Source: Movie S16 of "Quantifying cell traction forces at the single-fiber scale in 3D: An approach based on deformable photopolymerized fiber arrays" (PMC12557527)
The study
The authors print arrays of suspended, deformable hydrogel fibers by two-photon polymerization, coat them with far-red fluorescent fibronectin, seed cells on them, and compute the forces on each fiber from how far it bends.

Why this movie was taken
It is one of four macrophage movies with different fiber stiffness or spacing. A mouse macrophage expressing Lifeact-GFP (actin label; cell shown in blue) is on one layer of stiff fibers (exposure 800 µs, stiffness 8.8 nN/µm, length 160 µm, lateral spacing 10 µm). Left: deflection map, 0 to 1.5 µm, measured from the straight line joining each fiber's ends. Right: force density map, 0 to 1.8 nN/µm, computed only where cell and fiber overlap; forces along the fiber axis are not counted. Each map has two renderings side by side; the caption lists maximum projection, top and side views, but the panels are not labelled. Bottom: contractility (summed force, nN) against time in minutes. Stated duration 130 min; no scale bar.

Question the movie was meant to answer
Where and how strongly does a macrophage bend and pull on stiff fibers, and does its total force change over time?

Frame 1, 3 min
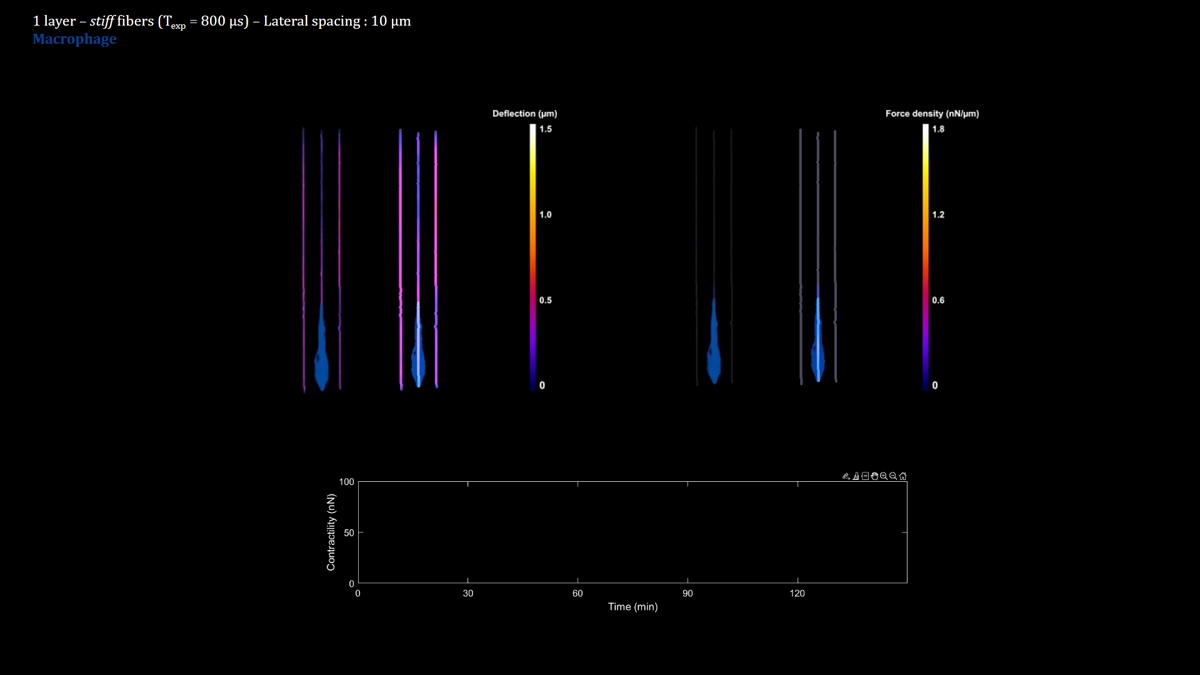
A mouse macrophage is clinging to a single stiff fiber, its body near one end and a long, thin extension reaching along the fiber toward mid-span. In general, macrophages grip fibronectin through integrins linked to actin, and actin polymerization and myosin II pull on those contacts. They migrate in an amoeboid or mesenchymal way, usually with weaker, shorter-lived adhesions than fibroblasts. Lifeact-GFP marks the cell's F-actin, but the filled rendering gives its outline rather than its actin architecture. The tapered shape suggests that the fiber guides protrusion, with the extension probably either a leading protrusion or a trailing tail; one frame cannot show which.

Each suspended fiber acts as a force gauge, and the experiment asks where the cell bends it and whether the total changes. Purely axial pulling, which an aligned cell might favour, would go uncounted.

For now the macrophage appears to exert little measurable sideways force: force density under it is near the bottom of the scale, and no contractility curve has been drawn yet. The two neighbouring fibers, which it does not visibly touch, already read a few tenths of a micrometre of deflection, so much of this bending is probably built-in curvature or tracking error rather than traction.

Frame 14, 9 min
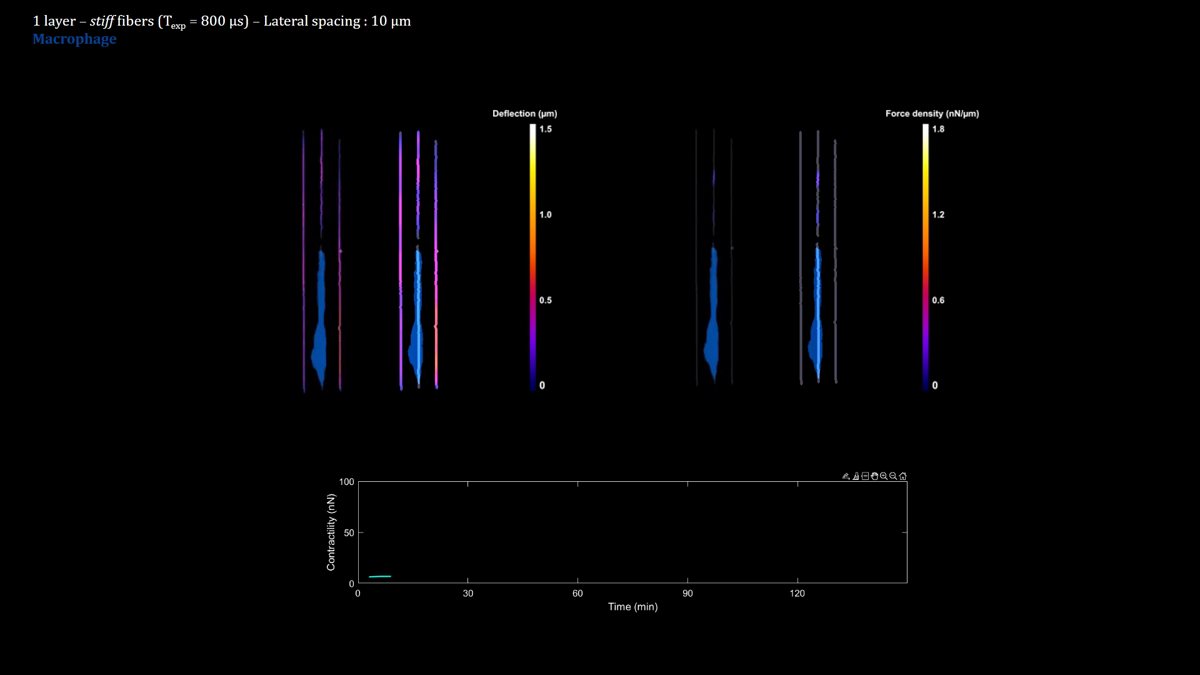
The macrophage is lengthening along its fiber: the tip advances roughly 30 µm in 6 min, to just past mid-span, while the body stays near the fiber's end. That makes the extension a leading protrusion rather than a trailing tail. At about 5 µm/min, actin polymerization probably drives the tip, with fibronectin adhesions holding it to the fiber. The body now bulges to one side but does not visibly reach a neighbour.

This elongation costs little measurable sideways force. Contractility, now plotted, is nearly flat at 6–7 nN, consistent with weak pulling or pulling mostly along the uncounted axis.

Faint force patches appear on the same fiber well ahead of the tip. They could mark a process too thin to be rendered, but the fiber trace is broken there, so tracking error is equally plausible. An untouched neighbour also reads more deflection beside the body, but its trace has been cut short, shifting the reference line and supporting the earlier caution about artefact.

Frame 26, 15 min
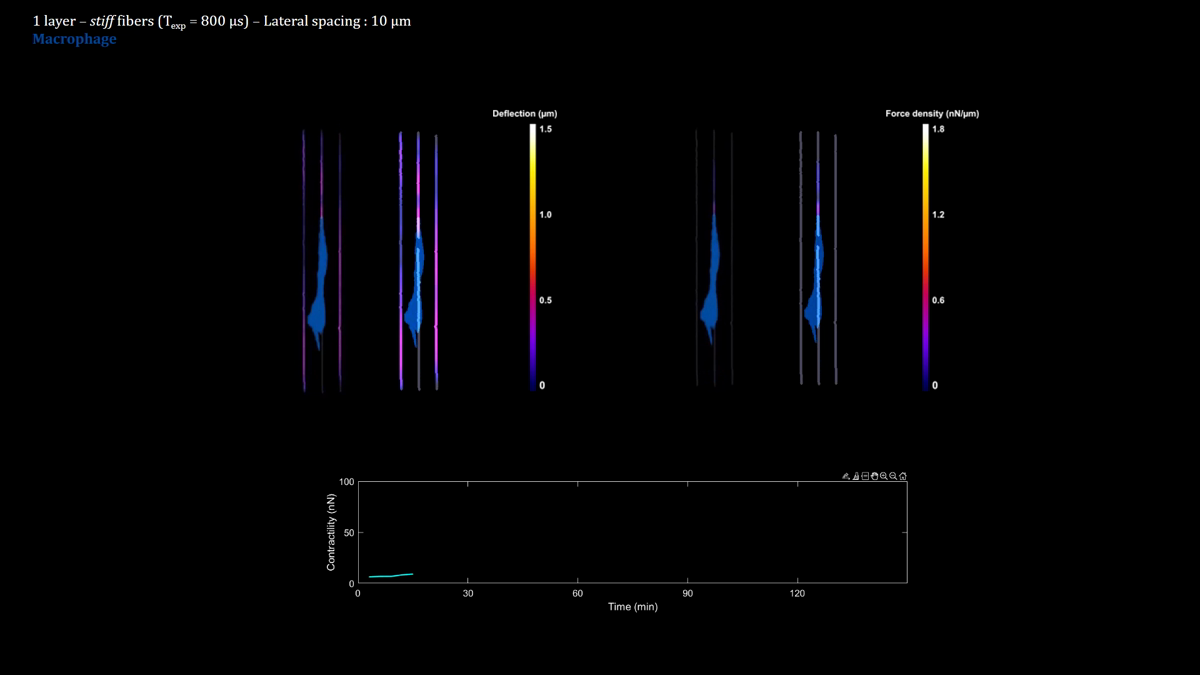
The macrophage has moved from elongating to whole-cell migration. The tip advanced about 20 µm, the body followed by a similar distance, and only then did the rear let go, withdrawing about 20 µm in the last 3 min. Cell length is back near 80 µm. This order suggests that front adhesions held while rear adhesions failed, probably under myosin II tension. The narrow tail now hangs beside the fiber, as if peeled off it, and the vacated fiber reads close to zero deflection.

The body again bulges toward a neighbour without clear contact, so the cell still seems to travel on one fiber.

Contractility edges from about 7 to 9 nN, with weak force density near the tip, perhaps reflecting firmer front grip. At this stiffness, though, 2 nN corresponds to only about 0.2 µm of bending, close to the background variation. The other neighbour's raised deflection has subsided without any contact, further supporting artefact.

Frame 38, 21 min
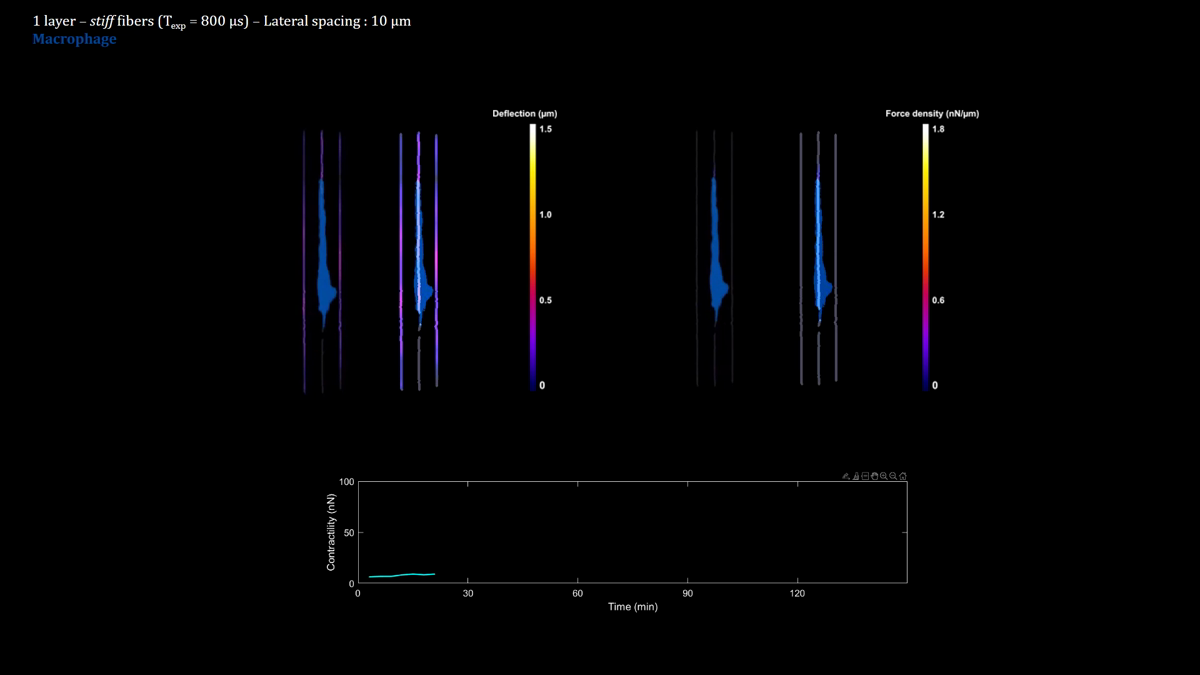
The macrophage keeps crawling along its fiber, alternating between moving as a whole and extending its front. Tip, body and tail all advanced about 13–15 µm in the first 3 min. Then the rear stalled while the tip gained another 9 µm, stretching the cell to roughly 90 µm. Rear adhesions are probably holding again while actin polymerization drives the front.

The tail has come back into line with the fiber, and the body's main bulge has switched sides, ending within a few micrometres of the other neighbour without visible contact. The cell body probably shifts around the fiber or pushes out transient lobes.

Contractility stays near 9 nN, so this travel needs little added sideways force. The weak force near the tip has faded, which weakens the earlier idea of firmer front grip. The vacated fiber's near-zero reading is also poor evidence of release: it rose to about 0.4–0.5 µm at 18 min before returning to baseline, probably through tracking error.

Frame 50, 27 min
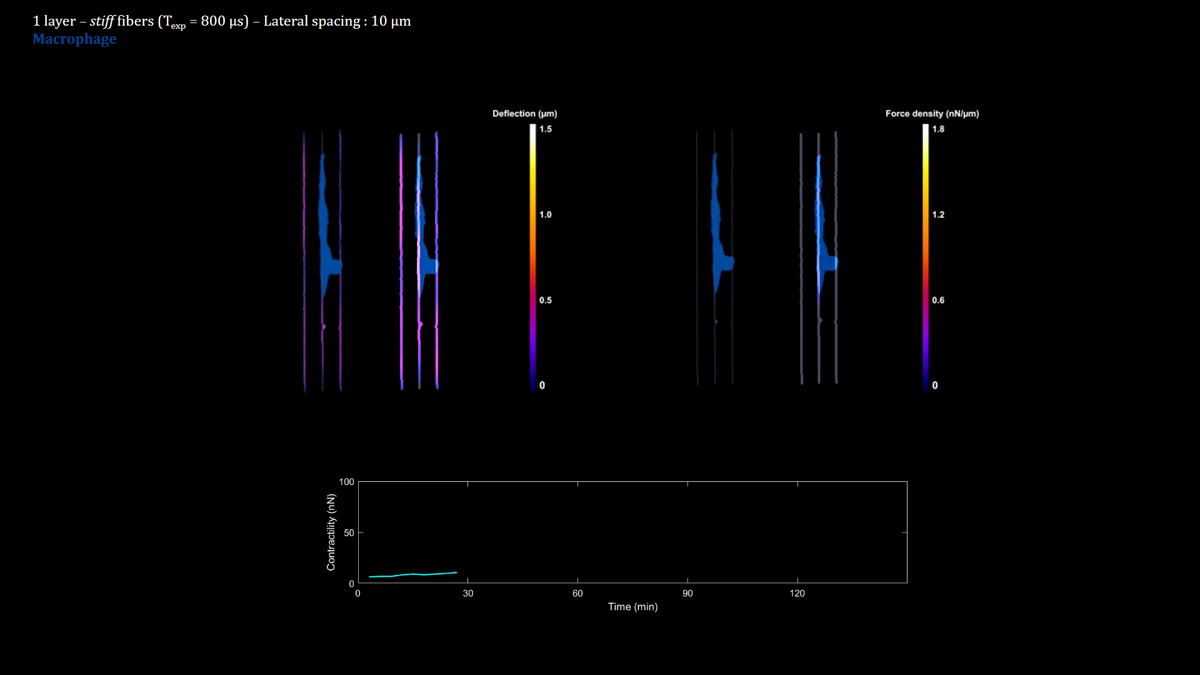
The macrophage now appears to bridge two fibers: the lobe that had stopped just short of the neighbour reaches it by 24 min and, by 27 min, has become a blunt arm about 9 µm wide overlapping that fiber. The lobe was therefore more than a transient bulge. Actin polymerization probably drove it across the gap, with integrins perhaps beginning to bind the fibronectin.

The cell keeps crawling meanwhile. Its tip gains about 15 µm and its rear nearly 20 µm, so the rear has resumed following. The arm moved roughly 8 µm forward with the body after first touching, which suggests sliding or rapidly renewed contact rather than a fixed anchor.

Contractility creeps from about 9 to 10–11 nN. Some of that may simply be the second fiber entering the sum. The touched fiber shows no distinct bend at the contact, and the untouched neighbour reads similar deflection, so strong pulling between fibers is not yet evident.

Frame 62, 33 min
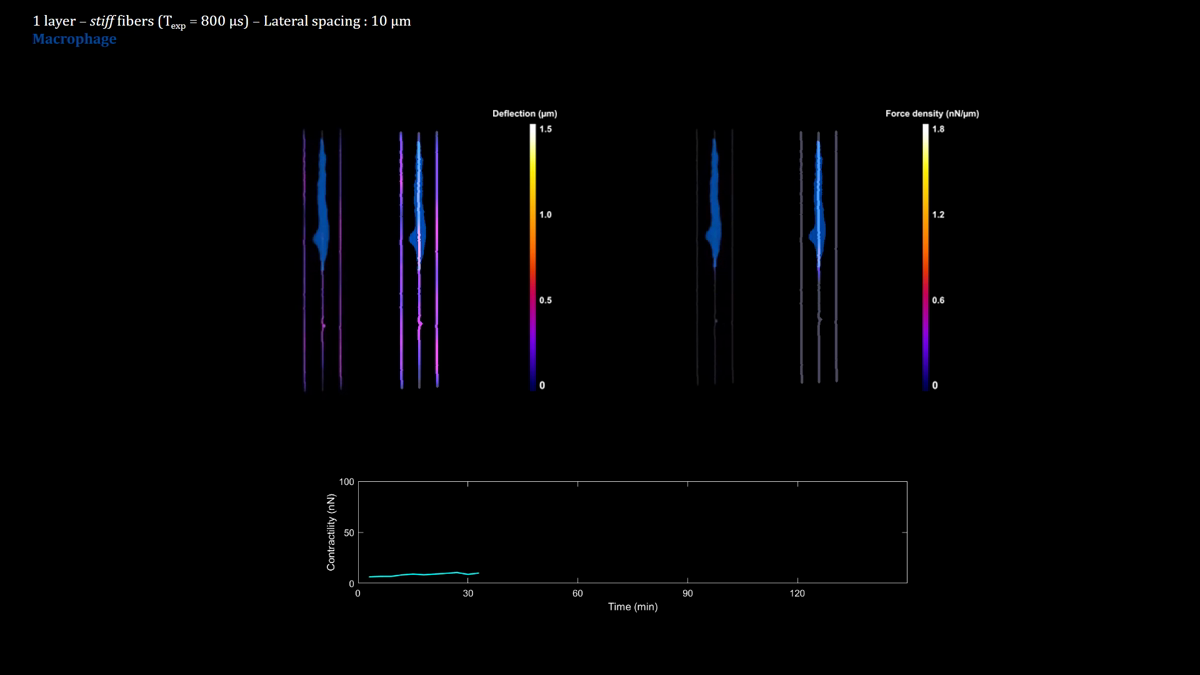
The macrophage has let go of the second fiber and returned to crawling on one. Its blunt arm is gone within 3 min of its broadest contact, drawn back into a rounded body bulge, and by 33 min a small lobe points toward the opposite neighbour without touching it. Such short-lived contact suggests exploratory probing with few mature adhesions, the arm probably collapsing through actin disassembly and cortical myosin II contraction. The released fiber shows no clear recoil, so the arm probably never pulled hard.

Migration meanwhile slows. Tip and rear advance roughly 8 and 12 µm in the first 3 min, then only a few micrometres at most. The tip now lies about 5 µm from the fiber's end, where the support may be limiting further protrusion.

Contractility dips from about 10–11 to 9 nN as the arm leaves, then returns to about 10 nN. The dip is not firm evidence of relaxation: the second fiber left the sum just as the trace beneath the cell body was broken.

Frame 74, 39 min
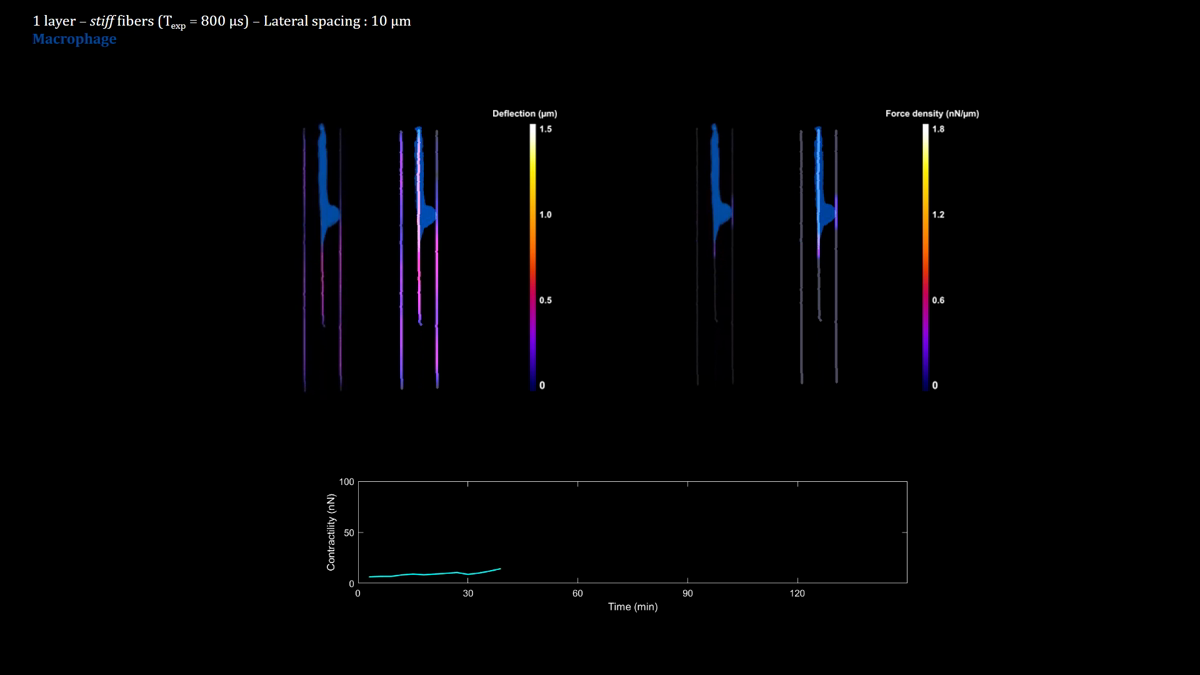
The macrophage is now probing both neighbours in turn while the rest of the cell keeps moving along its fiber. The small lobe seen at 33 min became an arm reaching that neighbour by 36 min. By 39 min it was gone, and a new arm touched the opposite fiber, the one contacted earlier. Such fast alternation suggests new actin-driven protrusions on short-lived adhesions, though the cell body may also have rolled around its fiber.

Unlike the earlier contact, each touch now carries a force patch, roughly 0.5 nN/µm on the first fiber and somewhat weaker on the second, so integrins are probably transmitting some sideways load. Contractility rises from about 10 to 14–15 nN. Part may be artefact: the main fiber's trace is cut short at 39 min, shifting its reference line, and neither neighbour shows a sharp bend.

The rear advances about 16 µm, and the tip about 9 µm, mostly in the last 3 min, reaching just past the fiber's end. The support was therefore not a firm stop.

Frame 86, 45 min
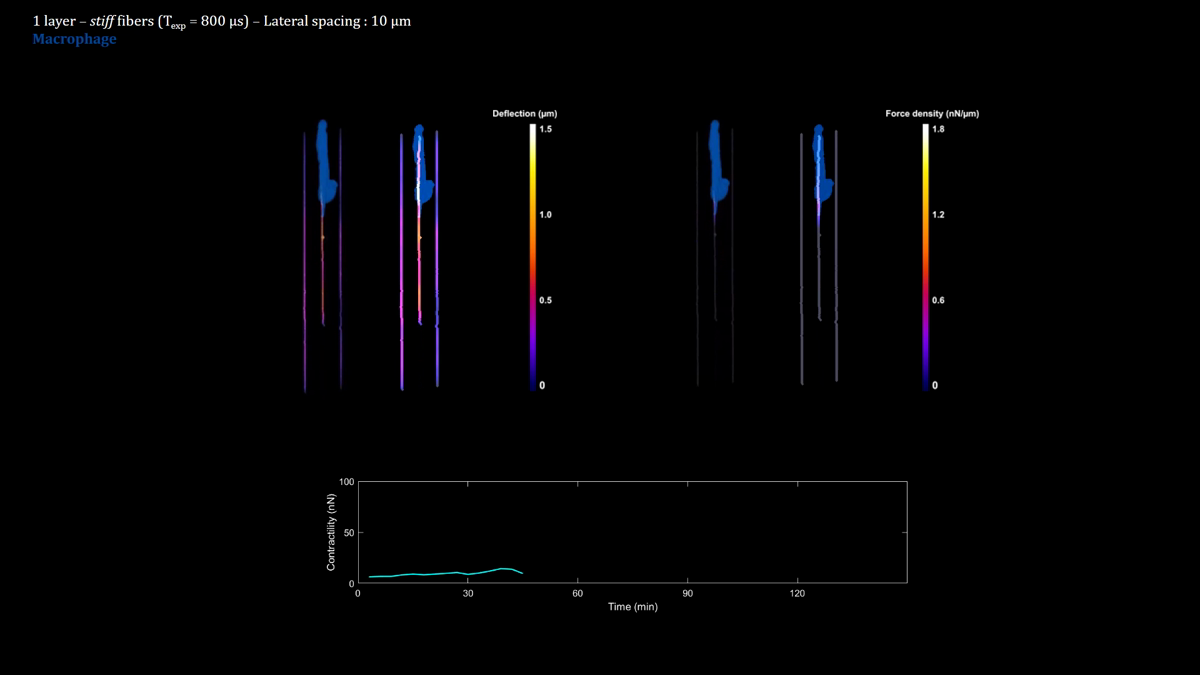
The macrophage's rear keeps crawling toward the fiber's end while its front reaches the limit of what was imaged. The rear advances about 16 µm over 6 min, probably as adhesions there release under myosin II tension. The tip gains only about 2 µm, but by 42 min it has reached the edge of the imaged volume, about 5 µm beyond the fiber's end. Whether the front has stalled against the support or is spreading onto it out of view therefore cannot be told, and the visible cell length, about 55 µm, is only a minimum.

The arm on the neighbour is gone by 42 min, and a lobe pointing back at that fiber by 45 min stops just short of it.

Contractility holds near 14 nN at 42 min, with no neighbour contact, then falls to about 10 nN. Pulling on neighbours therefore cannot by itself explain the raised values, which I leaned on earlier. The 42-min force patch under the body coincides with a broken trace, so a true pull on the main fiber followed by relaxation remains uncertain.

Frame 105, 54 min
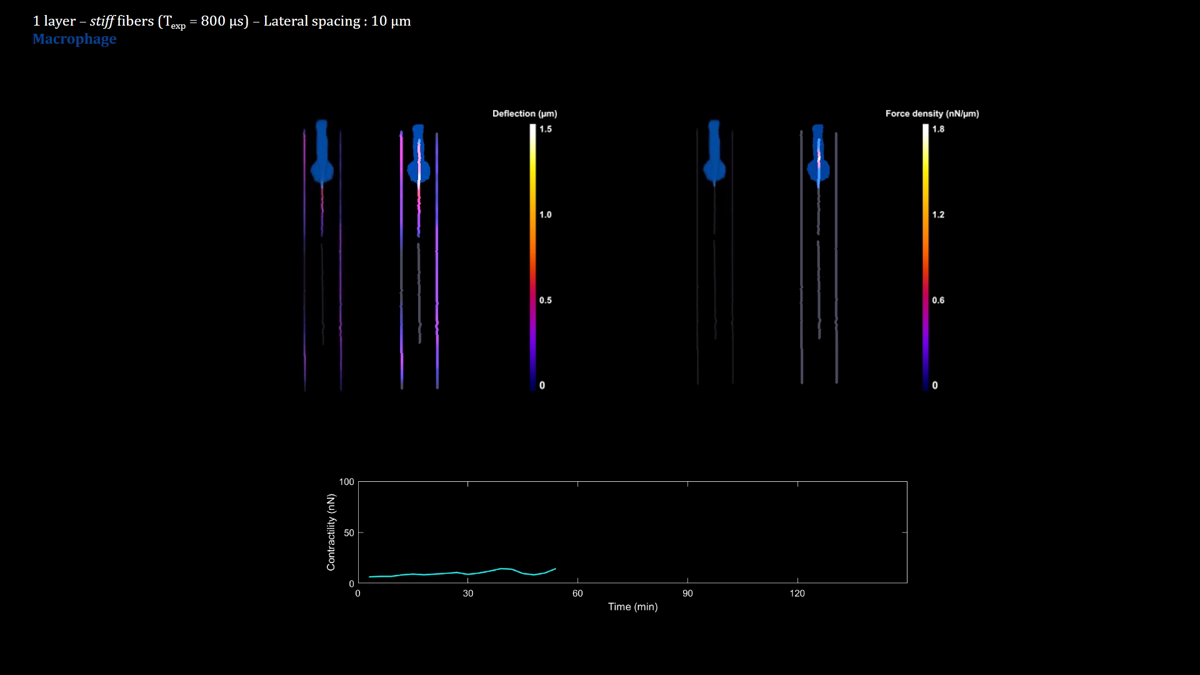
The macrophage's rear and body close up on the fiber's end, but its true front is out of view, so whether the whole cell is compacting cannot be judged. The rear advances another 17 µm or so over 9 min, slowly and steadily, which fits myosin II-driven retraction. From 48 to 54 min the front is cut off square at the edge of the imaged volume and is roughly 6 µm wide there, so the cell probably continues onto the support. The visible area shrinks by about 14%, as expected if material is leaving the view, although a thickening body could do the same.

Probing fades. By 48 min the lobe has switched sides to just reach or nearly touch the other neighbour; it then withdraws, leaving a nearly symmetric body about 13 µm wide and clear of both.

Contractility bottoms at about 8 nN at 48 min, then climbs to about 14 nN, with a force patch just ahead of the body. Sideways tension may be increasing there, but the fiber does not visibly shift, perhaps because it is hard to bend near its end. Its trace stays broken, an untouched neighbour's deflection also rises, and any pull on the support goes uncounted, so the rise is not secure.

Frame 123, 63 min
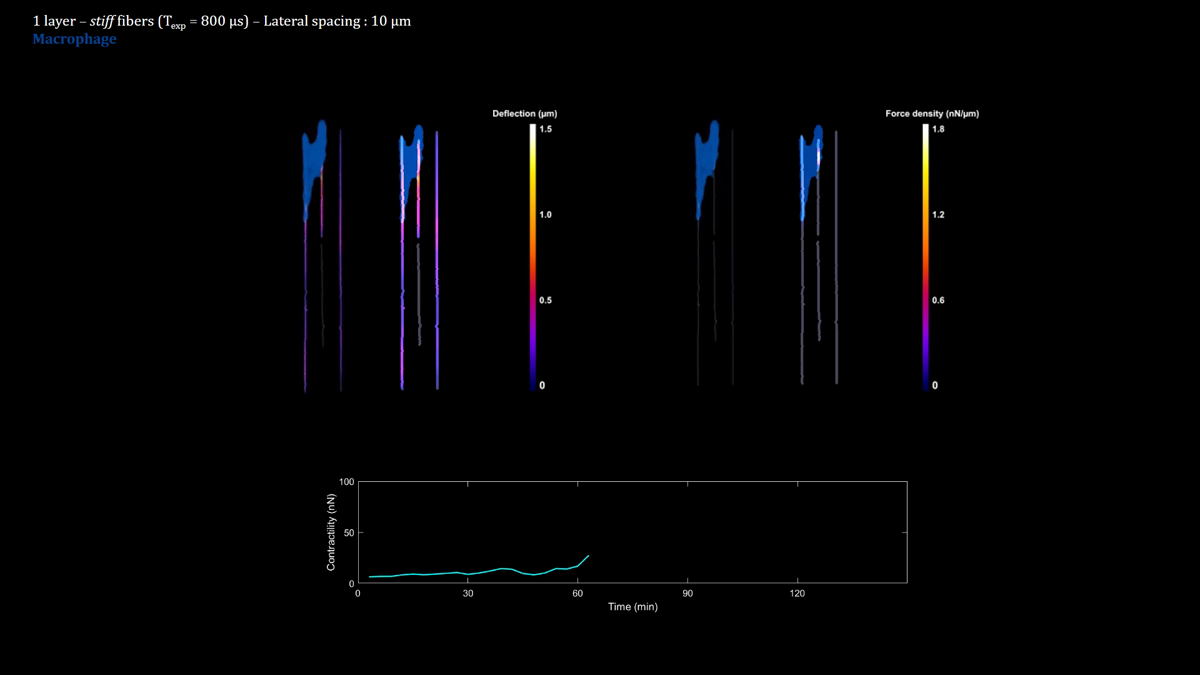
The macrophage is transferring onto a neighbouring fiber and reversing there, so the fading of probing I described was only a pause. Within 3 min a broad arm crosses the gap, and its contact grows from just over 20 to nearly 40 and then about 50 µm. It first spreads both ways, then only back toward mid-span at roughly 3–4 µm/min, probably through actin polymerization on new integrin–fibronectin adhesions.

The old front still reaches the edge of the imaged volume, while the cell's rear on the original fiber moves up only about 5–6 µm. The cell is thus left stretched between two fibers, with a concave free edge that suggests tension between anchored sites.

Contractility stays near 14 nN at first contact, reaches about 17 nN at 60 min, then jumps to about 27–28 nN. This lag suggests that adhesions matured, or contact spread, before myosin II loaded them. The added fiber contributes to the sum, and the original fiber's trace remains broken, so the value is uncertain. The pull itself is convincing: by 63 min the two fibers sit about 1 µm closer together beside the bridge than before the transfer, while spacing at their far ends changes little. A force patch also intensifies on the original fiber.

